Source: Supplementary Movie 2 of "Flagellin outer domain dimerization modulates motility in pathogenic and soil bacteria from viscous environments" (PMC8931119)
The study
The authors solve cryo-EM structures of flagellar filaments from several bacteria, including enterohaemorrhagic E. coli O157:H7 (EHEC), and test how the outer domains of flagellin relate to filament shape and swimming. Live swimming cells are filmed to watch the filaments at work.

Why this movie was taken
It is part of the description of wild-type EHEC O157:H7 swimming, and is meant to show a cell carrying many labelled flagellar filaments; a companion movie shows a cell with two. Living cells were labelled with Alexa Fluor 546 NHS ester, a dye that binds amine groups on proteins; in these greyscale frames, brighter means more dye signal. Laser scanning confocal microscope, 40x water objective, single panel, several cells in the field. Frames are 210 ms apart; there are 18 frames. No scale bar is described; the original images were 256 x 256 pixels covering 83.78 µm, but whether this 233 x 154 pixel file keeps that scale is not stated.

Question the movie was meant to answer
How does a wild-type EHEC cell with many flagellar filaments move over time, and how are its filaments arranged as it moves?

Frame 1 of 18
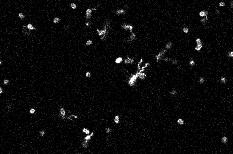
Each EHEC cell is a short rod driven by several flagella. At the base of each, a rotary motor in the envelope, powered by ion flow, turns a hook and a long helical filament built from thousands of flagellin subunits. In E. coli generally, counterclockwise rotation lets the filaments gather into a bundle behind the cell and push it forward, while a switch to clockwise by one or more motors loosens the bundle and reorients the cell. The filament's helical shape sets the thrust, so the study asks how flagellin's outer domains affect that shape and swimming. The dye reacts with exposed amines, marking both body and filaments.

The central cell now has its filaments only partly gathered. From one end of its bright, elongated body a thick common stalk emerges, then splits into at least two wavy strands. A rounder mass beside the stalk resembles the compact bodies nearby, so it is probably a separate cell. The waviness fits helical filaments, although line-by-line scanning can distort anything rotating fast. The splayed arrangement could be a loosened bundle during a tumble, or a bundle that never closes fully; one frame cannot tell, nor show whether the cell is swimming. Most neighbours appear as compact bodies without resolvable filaments, perhaps sheared off, too faint or out of focus, but a few are dim with long streaks, probably filament-bearing cells partly out of focus.

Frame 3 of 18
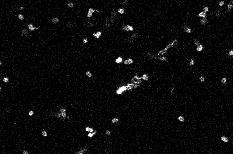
The central cell is now swimming, body first with its filaments trailing, as expected when most motors turn counterclockwise and push from behind. Over 0.42 s the body advances about two body lengths, roughly 5 µm if the original scale holds, or about 12 µm/s. It moves in both intervals, and its heading swings as it goes: midway the body lies at an angle to its tail, then the two line up. The filaments have drawn from a splayed fork into a narrower, more streamlined tail, but separate strands remain visible. The tail looks longer than it is because its end overlaps the neighbouring cell the swimmer is leaving behind. This is probably a loose bundle forming after reorientation, although drag alone could sweep filaments backward, and motor direction cannot be seen.

Most compact neighbours only jiggle or turn on the spot, consistent with Brownian motion. Two dim, streaked cells nearby are moving apart from each other, one at very roughly 9 µm/s and one more slowly, so they are probably swimming too. Travel in such different directions points to propulsion rather than flow.

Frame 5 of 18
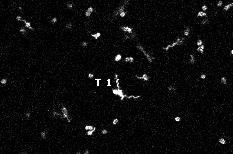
The central cell has stopped its run and is tumbling: its loose bundle has come apart and its body is turning in place. The body slows to about 1.3 µm of travel in the first 0.21 s (if the original scale holds), then under 1 µm, while its long axis swings through roughly 60°. The trailing filaments first fork at the rear, then spread until one wavy strand stands out from the body's side and another extends from the rear. The on-screen "T 1" marks this as the first tumble.

In E. coli, such unbundling follows a switch of one or more motors to clockwise, which can also change a filament's helical form. Here the two strands differ: waves on the rear strand repeat about every 2.2 µm, nearer the normal form (2.5–3.0 µm by electron microscopy, PMC7522084), while those on the side strand repeat about every 1.2 µm, like the curly form (1.3 µm, PMC7522084). The side strand may therefore belong to a motor that switched while the rear one did not. This is only suggestive, since line scanning can compress the wave of a rotating filament that lies across the scan lines. Each strand may still contain several filaments.

The neighbour that lay beside the tail is now clearly a separate cell with its own thin filament.

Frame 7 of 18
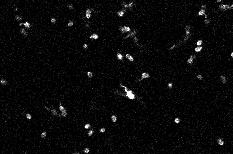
The central cell leaves the tumble and starts a new run, with its former rear apparently leading. It covers about 1.2 µm in the first 0.21 s and about 2.6 µm in the second (original scale assumed), regaining its earlier speed of roughly 12 µm/s on a heading about 130° from the first run. The strand that stood out from the body's side swings back within one interval and then trails in line with the body. Because the body's axis turns little meanwhile, the cell probably reversed by regrouping filaments at its opposite end, although an unseen flip between scans is possible. In other E. coli work, filaments do roll to the other pole and re-form a bundle there (PMC7326100), and bundles of curly filaments can also push a cell backward (PMC7522084). Either could explain the renewed push here, and motor direction is not visible.

Regrouping may be incomplete. The old rear strand is no longer sharp, but faint streaks persist beside the tail and ahead of the body, probably filaments out of focus or rotating too fast to resolve. The compact neighbours still only jiggle, while two dim, streaked cells keep travelling in other directions, so flow does not explain the reversal.

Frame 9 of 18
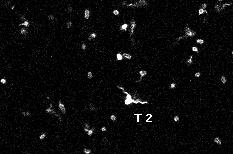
The central cell has tumbled again after a run of only about 0.4 s, probably because one or more motors switched to clockwise and broke up the new bundle. Within one 0.21 s interval, its single trailing tail gives way to at least three wavy strands: two on the former trailing side and one from near the leading end. The body still drifts about 2 µm forward and off course as the strands open (original scale assumed), then about 1.4 µm backward, nearly opposite to the run, so the run has ended. Its outline is also rounder than before, as if the rod were tipping partly end-on.

By the end, two strands remain distinct. The two trailing-side strands have probably come together, although one could have left the focal plane. This may be the start of rebundling, but the wide angle between strands shows it is incomplete.

The strand near the leading end appears where faint streaks were seen earlier, supporting the idea that some filaments never joined the rear bundle. Its waves repeat about every 2.1 µm when it is sharpest, closest to the normal form, so it need not be the filament whose motor switched. "T 2" marks a second tumble.

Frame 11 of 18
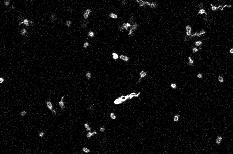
The central cell is ending its second tumble by regathering its filaments into a tail, probably as its motors return to counterclockwise. The body first lies nearly at right angles to a thick tail, whose two strands are still parted at the tip. It then swings roughly 60° into line within 0.21 s. The tail forms on the side where the strand near the former leading end had stood, and the body now heads back roughly the way it came, so this tumble too nearly reverses the cell. The strand that trailed in the last run shrinks to a detached fragment beside the body, then vanishes. It has probably been drawn into the bundle, although it could have left the focal plane.

The bundle remains loose: gaps show between strands in the tail and near the body. The body shifts only about 1.6 µm per interval (original scale assumed), so much of this motion is realignment, and a sustained run is not yet established. The missing "T 2" fits the tumble having ended.

Several neighbours now show wavy filaments yet do not travel. Having a filament is evidently not enough to swim; their motors may be stalled or inactive, or thrust too weak. They jiggle and drift much as the filament-free cells do, so they are probably loose in the fluid, with no sign of being fixed to the glass.

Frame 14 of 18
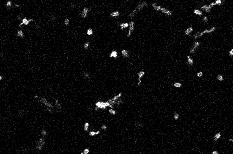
The central cell is now running, even though its filament bundle keeps opening and partly closing. Its body leads throughout, covering about 6 µm in 0.63 s, or roughly 10 µm/s (original scale assumed), which confirms that the second tumble has ended. The trailing tail first splits into two wavy strands, with a short strand standing out near the body, then gathers into one ragged tail as the body swings back into line. By the end it is parting again: one strand leaves at an angle beside dimmer filament signal. Enough motors are probably still turning counterclockwise to push, so a tight bundle is evidently not required for propulsion. The final splaying could be a motor switching to clockwise, the start of another tumble, or simply a loose bundle; the body has not yet turned sharply.

Near the upper edge, a dim, wavy streak, probably another swimming cell, travels about 5 µm in nearly the opposite direction, further evidence against flow.

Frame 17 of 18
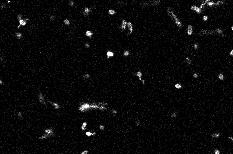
The central cell keeps running: the splaying I left open did not become another tumble. Within 0.21 s its filaments regather into a single wavy tail, and the body continues at a nearly steady pace, covering about 5.5 µm in 0.63 s, or roughly 9 µm/s (original scale assumed). Motor output therefore seems sustained, and the splaying was probably slack in a loose bundle, although one motor briefly reversing cannot be excluded.

The tail next bows into an arc as the body tilts, then straightens and frays again into at least two strands toward its tip. The tilting may be wobble, since the body must counter-rotate against its bundle and an off-centre bundle pushes unevenly; sampling is too slow to test this. Body and tail end dimmer while several neighbours stay bright, so the cell is probably leaving the focal plane rather than losing filaments.

The swimmer near the upper edge advances another 5 µm or so, brighter end first, while turning, which strengthens its identification as a cell pushed by trailing filaments.

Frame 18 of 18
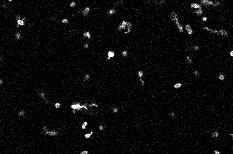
The central cell is still running at the last frame, pushed by a bundle that never becomes a single tight strand. Its body advances about 2.5 µm in 0.21 s (roughly 12 µm/s, original scale assumed) with little change of heading, so thrust seems undiminished. The filaments are sharp again: one wavy strand leaves the rear of the body, another lies farther back, offset and apparently detached, and a short piece projects from the body's side. The rear piece is probably the outer part of another filament whose base is out of focus, though scanning a rotating helix could also break up its image. The recovered brightness supports my view that the cell had drifted out of focus without losing filaments.

Near the upper edge, two cells with trailing filaments each shift roughly 1.5–2 µm, brighter end first, consistent with swimming. Most neighbours stay put, including one whose visible filament merely swings.

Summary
Rotary motors in the EHEC envelope turn helical flagellin filaments. In E. coli generally, counterclockwise rotation gathers them into a pushing bundle, and a clockwise switch loosens it, causing a tumble. The central cell began with partly splayed filaments (0 s), then swam body first at about 12 µm/s (original scale assumed throughout) with a loose tail (to 0.42 s). Its filaments spread apart and its body slowed and turned by 0.84 s ("T 1"). It then ran about 130° off its first heading, its former rear apparently leading, until about 1.26 s. At least three strands opened in a second tumble from 1.47 s ("T 2", to 1.89 s), and by 2.10 s the body had swung into line with a regathered tail, heading nearly back the way it came. It then ran at about 10 µm/s on average to the end (3.57 s), its bundle repeatedly fraying and partly closing. Motor direction was never visible, so switching is inferred. Most neighbours only jiggled and drifted slowly, while several dimmer, streaked cells swam in other directions.

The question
The cell alternates runs with brief tumbles, and both tumbles seen nearly reverse it. During runs its filaments trail as a loose, often divided tail (frames 3, 14, 18); during tumbles they diverge, from the side and rear (frame 5) or from opposite sides of the body (frames 8–9). The movie answers the movement clearly for this one cell, and the arrangement only partly. At most about three strands are distinct at once, each possibly containing several filaments, so "many" cannot be counted or assigned to attachment sites. Wave spacing can be estimated on the sharpest strands: about 2.1–2.2 µm on two, near the normal form, and about 1.2 µm on the side strand of the first tumble, suggesting a curly-like form. Scanning one focal plane every 0.21 s cannot resolve rotation, handedness or the steps of bundling, and may distort that last value.

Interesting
First, the cell kept its speed while its bundle frayed (frames 11–18). Several sub-bundles may push together, so tight bundling may be unnecessary. I am moderately sure, since scanning can break up a rotating helix. High-speed widefield imaging of cells with different filament numbers, tracking speed against strand separation, would test this.

Second, both tumbles turned the cell by about 130–150°, whereas E. coli tumbles in free liquid average about 60° (PMC7326100). After the first, it apparently swapped its leading pole (frames 5–7). Regrouping at either end could let it back out of obstacles. I am fairly sure of the changes in direction, less so of the pole swap, because a flip between scans could be missed, and two tumbles are too few to generalise. Jammed E. coli without CheY also reverse by rolling the bundle to the other pole, so motor switching is not strictly needed (PMC7326100). Marking one pole, filming faster and comparing wild-type with cheY-mutant EHEC would show which route this is.

Third, several neighbours show filaments yet do not swim. They jiggle and drift like filament-free cells, so sticking to the glass is an unlikely cause. They may be de-energised, damaged by labelling or left with too few working filaments; I cannot choose among these. A membrane-potential dye and comparison with unlabelled cells would help separate them.

